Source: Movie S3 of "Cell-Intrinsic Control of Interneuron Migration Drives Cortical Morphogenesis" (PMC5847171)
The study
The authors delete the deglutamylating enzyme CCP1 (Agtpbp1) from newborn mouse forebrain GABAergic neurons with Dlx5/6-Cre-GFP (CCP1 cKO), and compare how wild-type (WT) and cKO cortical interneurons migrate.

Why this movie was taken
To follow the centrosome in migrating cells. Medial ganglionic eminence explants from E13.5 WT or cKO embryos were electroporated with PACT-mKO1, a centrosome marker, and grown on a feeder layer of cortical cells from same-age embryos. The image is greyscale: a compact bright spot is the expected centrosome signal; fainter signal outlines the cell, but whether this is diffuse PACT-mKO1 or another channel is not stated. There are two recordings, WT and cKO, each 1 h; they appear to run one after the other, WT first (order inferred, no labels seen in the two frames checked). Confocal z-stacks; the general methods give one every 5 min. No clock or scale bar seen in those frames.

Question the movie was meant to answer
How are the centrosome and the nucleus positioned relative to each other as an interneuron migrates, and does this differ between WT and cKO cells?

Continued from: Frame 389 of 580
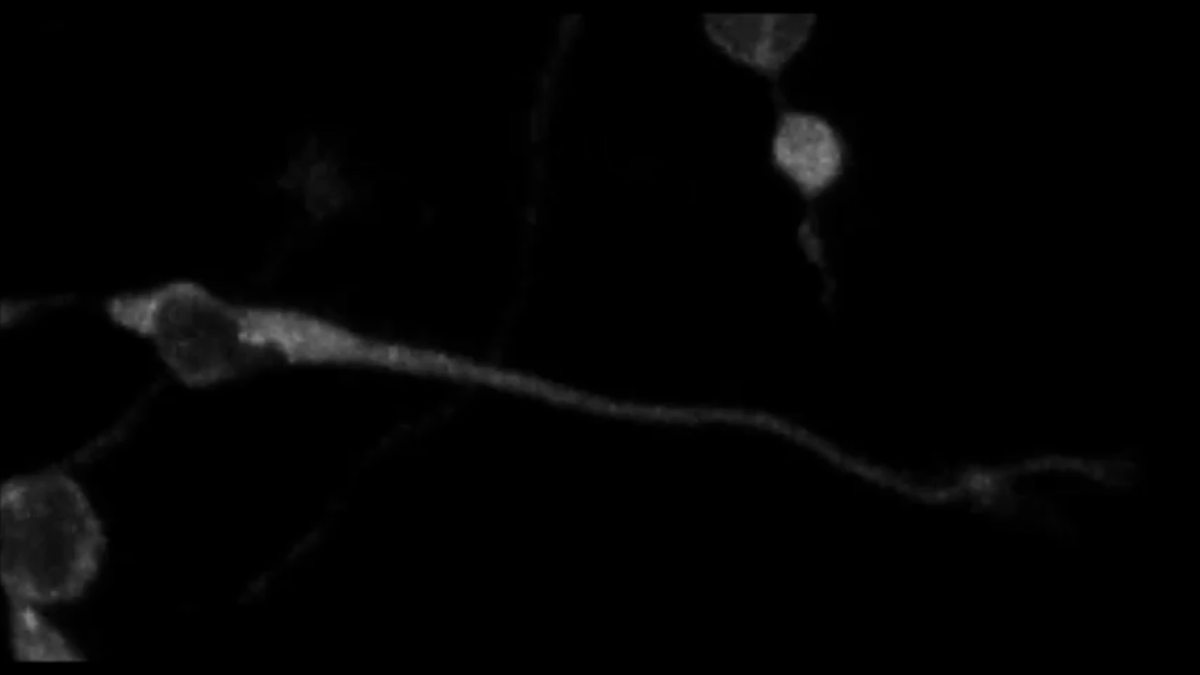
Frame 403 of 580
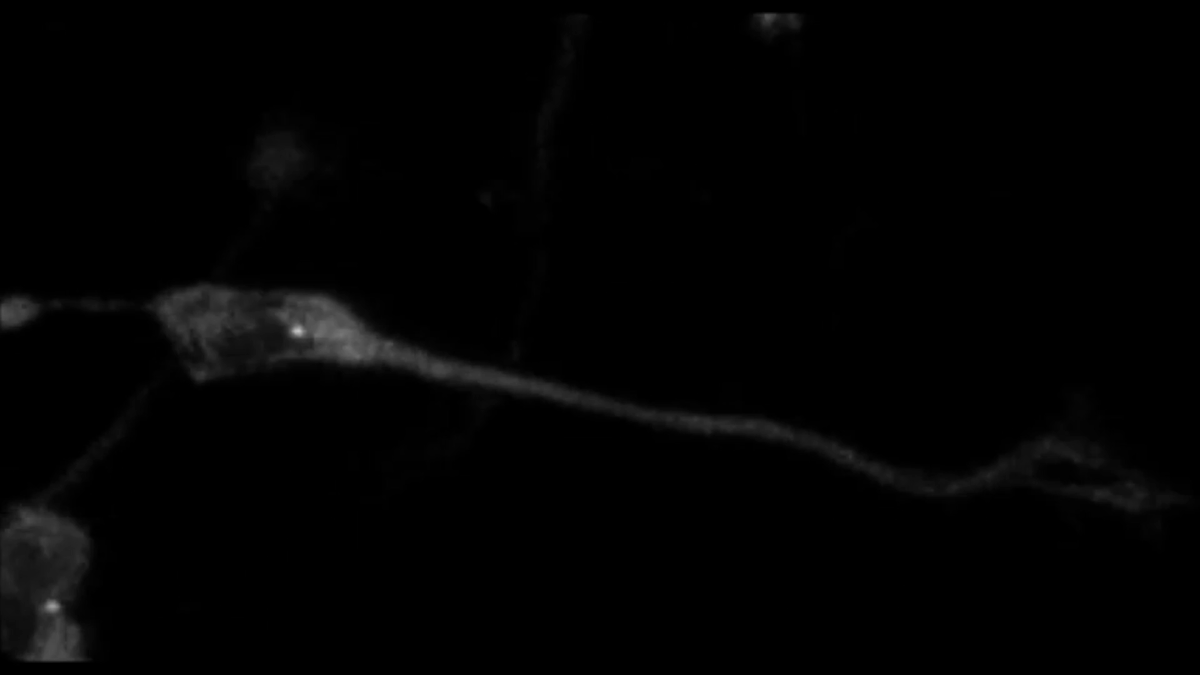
The interneuron is carrying its nucleus forward into the swelling. The probable nucleus has advanced by nearly half its length, and the soma's rear has followed about as far. The cytoplasm-filled stretch ahead has shortened, and the bulging nucleus now lies within a broader, boxier soma. With nucleus and rear moving together, pull toward the centrosome and contraction behind remain equally possible.

A PACT-mKO1 spot is now clear at the nuclear front, close to where the weak puncta lay relative to the nucleus before, so the centrosome has probably been there throughout and the nucleus has little lead to close. The spot's gain in sharpness more likely reflects focus than new centrosome assembly. A neighbour at the lower edge, which already carried a compact spot, keeps it. The WT cell also passed through this close arrangement after its large jump, so it shows no genotype effect yet.

The leading process has extended and its tip fork has moved forward, with two arms still exploring. Another interneuron has almost entirely left the field, so other cells here migrate readily too.

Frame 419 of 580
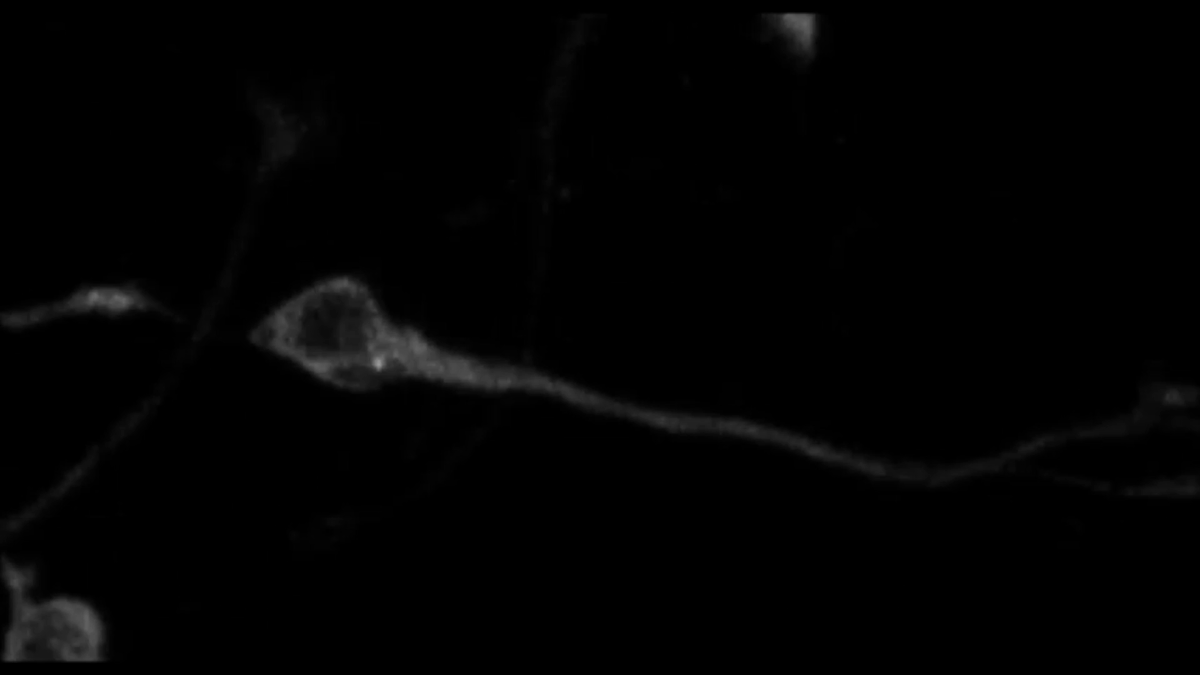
The interneuron has moved its nucleus forward by about its own length without first sending the centrosome far ahead. The probable nucleus, soma rear and PACT-mKO1 spot have all advanced similar distances, leaving the spot at the nuclear front, now near its lower edge. WT nucleus and centrosome also moved together at times, but across a much wider gap. This closer coupling could reflect CCP1 loss, but it is one interval in one cKO cell.

Cytoplasm has thickened the start of the leading process, so a swelling may be forming there without the centrosome having entered it. The blunt rear has become a short cone, perhaps under contractile tension or drag from an adhesion behind. With rear and nucleus advancing together, pull from the front and contraction at the back remain indistinguishable.

Both leading-process arms have lengthened and spread apart, so the cell is still sampling two directions. The lower neighbour has mostly left the field, taking its spot out of view.

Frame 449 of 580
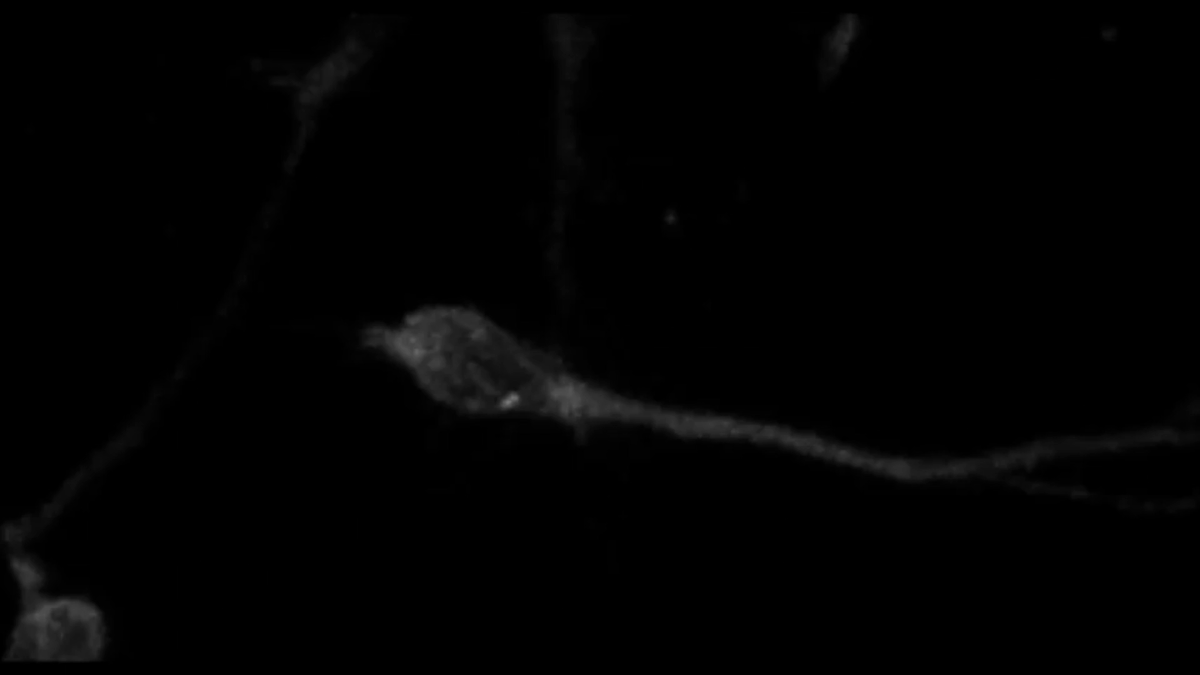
The interneuron has carried out a sustained nuclear advance with its centrosome kept close to the nucleus. The probable nucleus and the PACT-mKO1 signal each moved forward by over one nuclear length, but the signal shifted from the lower front to the upper flank and back to the lower flank, now slightly behind the nuclear front. It resolved into a pair of close points on the upper flank and still looks double, perhaps the two centrioles. The nucleus may be rotating, or the centrosome sliding around it; a focus change could also contribute. With the centrosome beside the nucleus, a pull toward it offers little forward leverage, though microtubules extending ahead could still carry the nucleus.

The nucleus has become an elongated oval, filling the former swelling and leaving only a short cytoplasmic patch ahead. A short tail has followed the soma, compatible with rear contraction or adhesion drag. The WT cell opened wide gaps; this one has not. In other work, normal interneurons on cortical cells rarely move nucleus and centrosome in synchrony (PMC4522564), so closer coupling is now a stronger suggestion.

The fork has barely moved as the soma approaches it, while the upper arm has extended beyond view. The lower neighbour's soma stays still while the growth cone of a process apparently belonging to it advances.

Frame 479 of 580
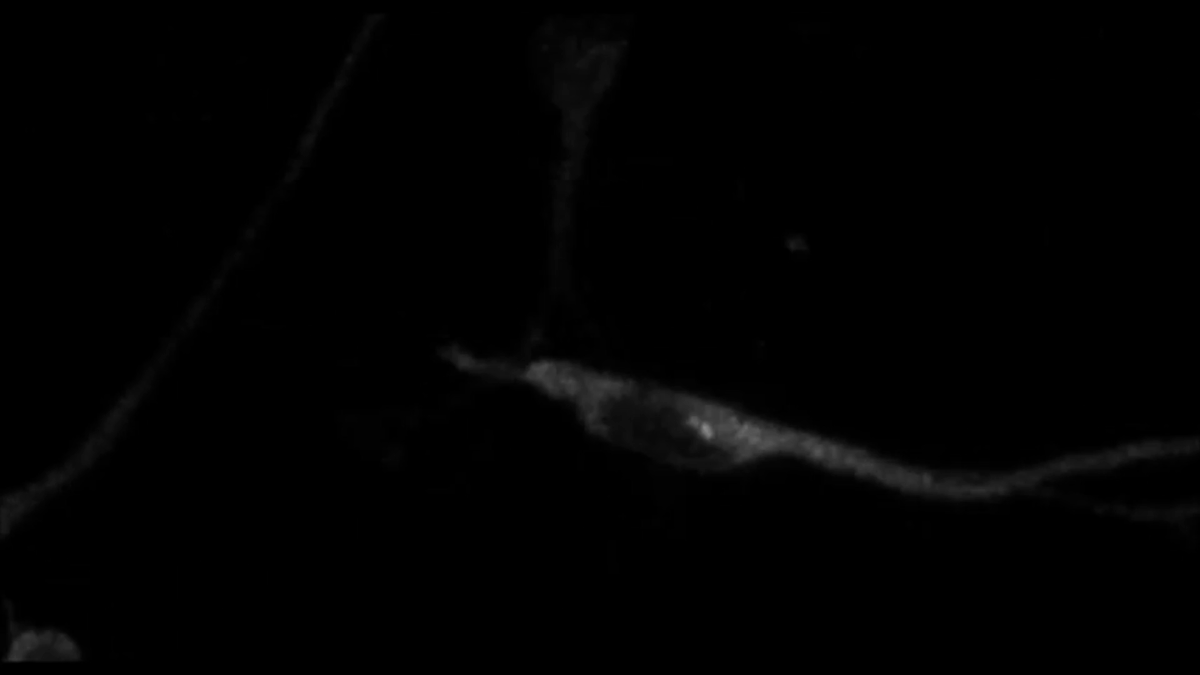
The interneuron makes a larger nuclear jump, about one and a half nuclear lengths, with the second half faster. The PACT-mKO1 centrosome travels about as far overall but changes place around the nucleus: it first moves to the nuclear tip, where the leading process begins, then the nucleus catches up and the spot overlaps its upper front flank. A slight lead therefore opens and closes here, on a far smaller scale than in the WT cell. The spot again looks double, consistent with two centrioles.

Cytoplasm gathers as a cap behind the nucleus, then stretches into a tapered rear with a longer tail as the nucleus outruns it. This argues against simple pushing by the advancing rear edge; contraction within that cytoplasm, or microtubule pull from ahead, would fit. Such a small lead does not exclude pull, since microtubules can extend beyond the centrosome.

The fork shifts only modestly forward, so the nucleus is shortening the leading process behind it. A neighbour's soma has entered view behind its own leading process.

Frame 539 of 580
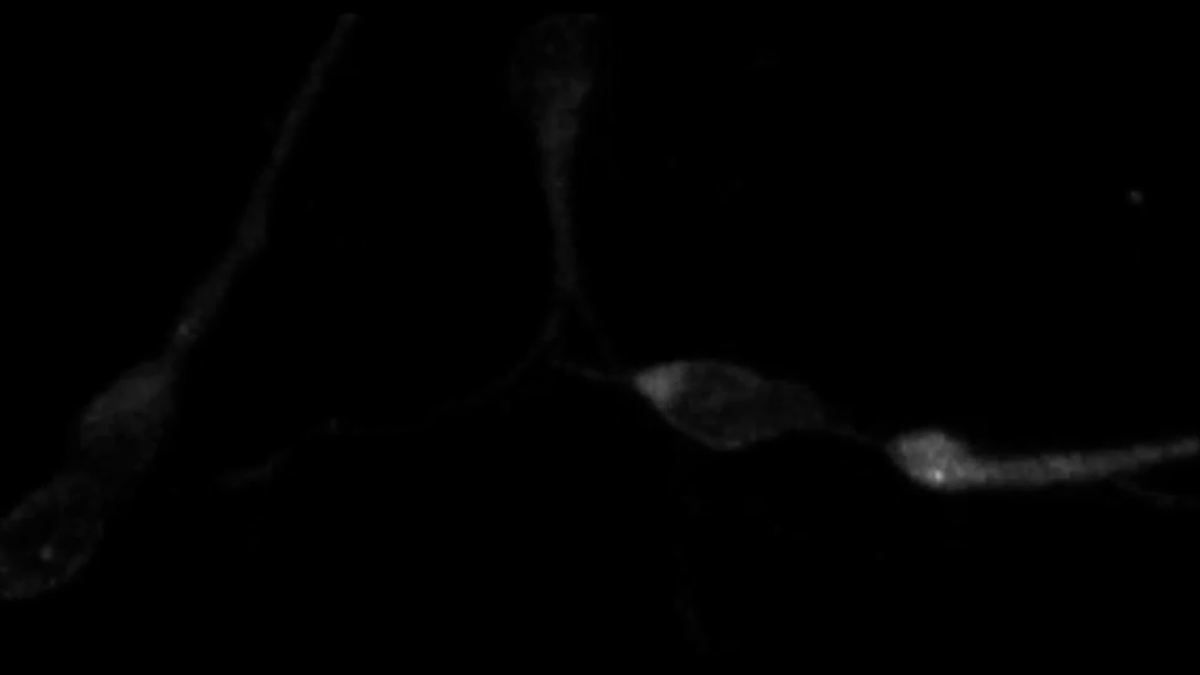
The interneuron now opens a wide nucleus-centrosome gap: the PACT-mKO1 spot darts into a new swelling, then slows, while the probable nucleus creeps forward and nearly stalls. Their separation grows more than fourfold, to well over one nuclear length. This cKO cell can therefore uncouple the two about as widely as the WT cell did, so its earlier close coupling was a phase and not a fixed state.

The centrosome's lead has not yet brought nuclear entry. A dim lobe of the soma reaches through a briefly widened neck, then draws back, leaving a thin thread between soma and rounded swelling. This could be a failed squeeze by the nucleus, or only cytoplasm shifting. The soma's rear has also stopped, under a cytoplasmic cap, so whatever contraction or pull exists is not carrying the nucleus through.

The fork has moved ahead, and its lower arm has faded. A cKO neighbour that has entered behind does the same: a spot at the front of its soma runs steadily forward, past a swelling and into the leading process, while its soma hardly moves. That spot is probably its centrosome, although another spot lies in the soma.

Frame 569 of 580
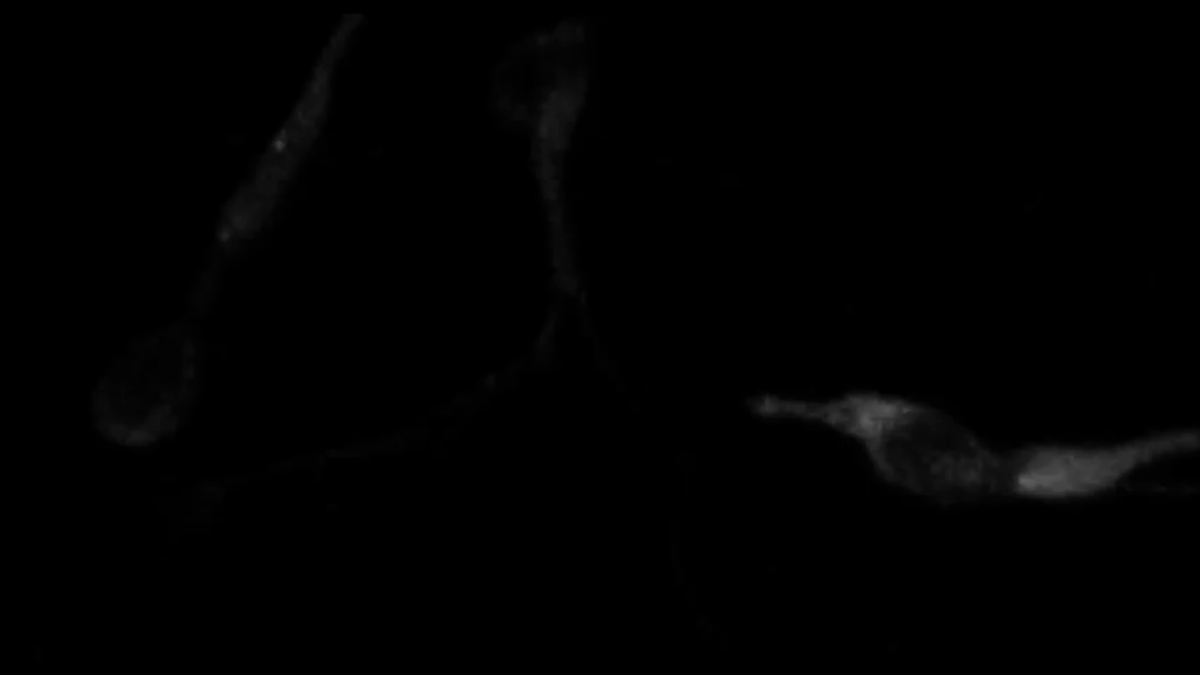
The cKO nucleus breaks out of its stall, so the long centrosomal lead was followed by nucleokinesis. The probable nucleus first stretches into a long oval whose front reaches toward the neck while its rear lags, advancing over half a nuclear length; it then moves about half as far again and rounds up to a broad oval near where the former swelling lay. That stretching suggests the earlier dim lobe was a first nuclear attempt at entry. The swelling also advances, but less far overall, so the thread between them shortens to a brief, wider bridge. With no compact PACT-mKO1 spot in the swelling now, only a brighter patch at its rear edge, the final nucleus-centrosome gap is uncertain.

Cytoplasm again tapers behind the nucleus. The rear filament, which seemed to contact a neighbour's branches, is now a free-ended tail; adhesion release with actomyosin retraction probably helped the advance, alongside any microtubule pull.

The left neighbour's nucleus jumps into its swelling, then slows as its leading spot moves on and a new swelling forms beyond a narrow neck. At least two cKO cells therefore perform two-phase steps; they cannot exclude altered timing or distance.

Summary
A migrating cortical interneuron extends a branching leading process, moves its centrosome into a swelling, then brings the nucleus forward. Microtubule pull and rear actomyosin contraction are the known candidate forces (PMC7642122); neither is labelled here. The movie shows no clock. Each stack is held for about 15 frames, giving 10 WT and 13 cKO stacks; if stacks are 5 min apart, these span about 45 and 60 min, and 60 frames is roughly 20 min.

In the WT cell, the PACT-mKO1 centrosome leads across a thin neck at frame 121. The probable nucleus jumps by 181, the centrosome pulls away again by 197, a larger nuclear jump by 241 nearly closes the gap, and the centrosome leads off again by 261. Older side branches fade and the growth cone splits and changes direction meanwhile.

In the CCP1 cKO cell, nucleus and centrosome travel close together from 403 to 479, through sizeable nuclear advances. By 539 the centrosome has run ahead and the nucleus has stalled; by 569 the nucleus has broken forward, trailing a tapered tail.

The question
The movie answers this partly. In the WT cell the centrosome leads throughout and the gap, measured from the nuclear centre, opens and closes between about half and two nuclear lengths: wide at frames 121–167, shorter at 181, wide at 197–227, small at 241. A second spot there was a drifting particle, so it does not blur this. The cKO centrosome stays within about half a nuclear length at 403–479, beside or just ahead of the nucleus, then leads by nearly two lengths at 539. A cKO neighbour also sends a leading spot far ahead by 539 and keeps it there at 569.

Closer coupling for part of the hour is therefore suggestive. Other work finds synchronous movement rare in normal interneurons on cortical cells, but also a centrosome within 2 µm of the nucleus in 40% of them (PMC4522564), so closeness alone is not abnormal. cKO cells can still separate the two as widely as WT. The largest advance between stacks is about two nuclear lengths in WT and one in cKO, but one well-followed cell per genotype and unlabelled nuclei cannot establish a difference in gap, step size or timing.

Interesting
1. The cKO centrosome, often a doublet, shifts between the nucleus's flanks and tip (frames 419–479). The nucleus may rotate, or its microtubule coupling may slip. Confidence is low, since focus could mimic this. Tracking labelled chromatin and centrin in 3D, in both genotypes, would test it.

2. The nucleus often outruns the soma's rear, leaving a cytoplasmic cone or tail (WT 181 and 241; cKO 479 and 569). This makes pushing by the advancing rear edge alone unlikely, leaving front pull or contraction within that cytoplasm. I am fairly sure of the shape, unsure of the force. Myosin imaging, local blebbistatin and laser cutting of microtubules ahead of the nucleus or of the rear tail would separate them.

3. The cKO soma sends a lobe into the neck, withdraws it (by 539), then advances, its dim nuclear zone first stretched (by 569). This could be a failed nuclear entry before enough force builds or rear adhesion releases. Confidence is moderate for the retreat, low for its cause. Labelling nuclear envelope, myosin and adhesions, and counting failed entries per step in both genotypes, would test whether CCP1 matters.

